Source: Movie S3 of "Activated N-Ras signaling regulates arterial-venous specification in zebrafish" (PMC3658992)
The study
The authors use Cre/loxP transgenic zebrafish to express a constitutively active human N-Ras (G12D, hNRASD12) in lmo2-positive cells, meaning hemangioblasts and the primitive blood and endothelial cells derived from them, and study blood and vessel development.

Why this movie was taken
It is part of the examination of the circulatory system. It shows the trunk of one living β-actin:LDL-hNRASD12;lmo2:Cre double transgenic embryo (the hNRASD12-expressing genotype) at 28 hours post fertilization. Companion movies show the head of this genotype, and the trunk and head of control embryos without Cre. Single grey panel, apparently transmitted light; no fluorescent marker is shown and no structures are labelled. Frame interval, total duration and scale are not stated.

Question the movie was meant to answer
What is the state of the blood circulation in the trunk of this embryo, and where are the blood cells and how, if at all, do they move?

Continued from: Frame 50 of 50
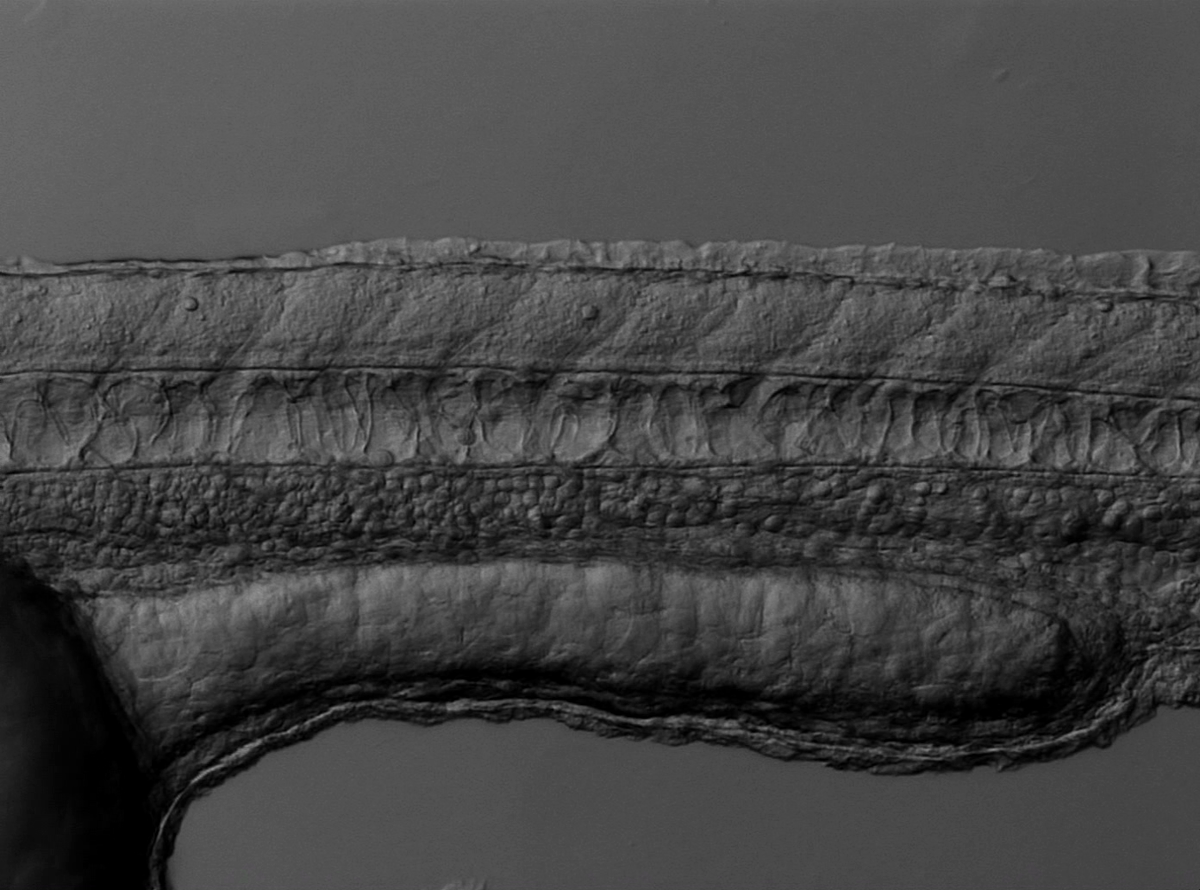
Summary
In normal zebrafish, primitive blood cells form in the intermediate cell mass, between notochord and yolk extension. Around the time the heart begins to beat, at about 25 hours, they enter circulation (PMC10415360) through the dorsal aorta and cardinal vein. In this 28-hour embryo, the probable blood cells stay packed where those vessels should run. No marker confirms their identity. From frame 1 the column is densest toward the yolk ball and looser toward the end of the yolk extension, and it keeps that layout through frame 50. No frame shows a stream of cells tailward or headward. Most displacement is shared with notochord and somites; beyond it, single cells slip against each other by at most about a third of a cell diameter over the whole movie. The notochord vacuoles, somite boundaries and yolk extension look intact, so general collapse or gross delay is unlikely. N-Ras G12D in the lmo2 lineage may have disturbed vessels, blood cells or both, but the movie does not show how. Real times are unknown because no frame interval is given.

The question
No bulk blood-cell circulation is visible in this trunk segment. The probable blood cells lie beneath the notochord and make no net movement along the body. The looser cells near the end of the yolk extension show this best, keeping their places and neighbours from frame 1 to frame 50. The companion control trunk of the same age shows cells streaming through two separate axial vessels, so flow would have been seen had it been present. The cells' only own movement is slow, uneven slipping with no common direction and no heartbeat-like rhythm. Brief pulses between frames and cell-free plasma flow remain possible. The cause is not revealed. In the companion head movie of this genotype the heart contracts about once every seven frames while blood cells lie packed and nearly still beside it, so a silent heart is not the likely general explanation, but weak pumping, closed vessels and retained cells remain open. The contrast with the control supports a link to N-Ras G12D, but one embryo of each kind cannot prove it.

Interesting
1. The column is graded, dense toward the yolk ball and looser tailward (frames 1 to 50). Blood cells may be overproduced or trapped more strongly at the front. The gradient is clear, its meaning uncertain. Counts of gata1-positive and dividing cells along the axis, against controls, would test this.

2. Fine lengthwise contours lie under the notochord beside the looser cells (frames 29 and 36). They could be endothelial walls, so vessels may have begun forming without an open, connected loop, or they could belong to the hypochord. Confidence is low. A kdrl reporter plus injected dye would show walls and lumen continuity.

3. The companion heart of this genotype beats, yet the trunk cells show no rhythmic rocking; a to-and-fro movement of even a few hundredths of a cell diameter at that rhythm would have stood out if the two movies share a frame interval. The pulse may therefore not reach these cells, perhaps because the vascular loop is closed upstream or the cells are tightly held. Confidence is moderate for the missing rhythm and low for the reason, since heart and trunk were filmed separately. High-speed imaging of heart and trunk in one embryo, with injected dye, would separate these.

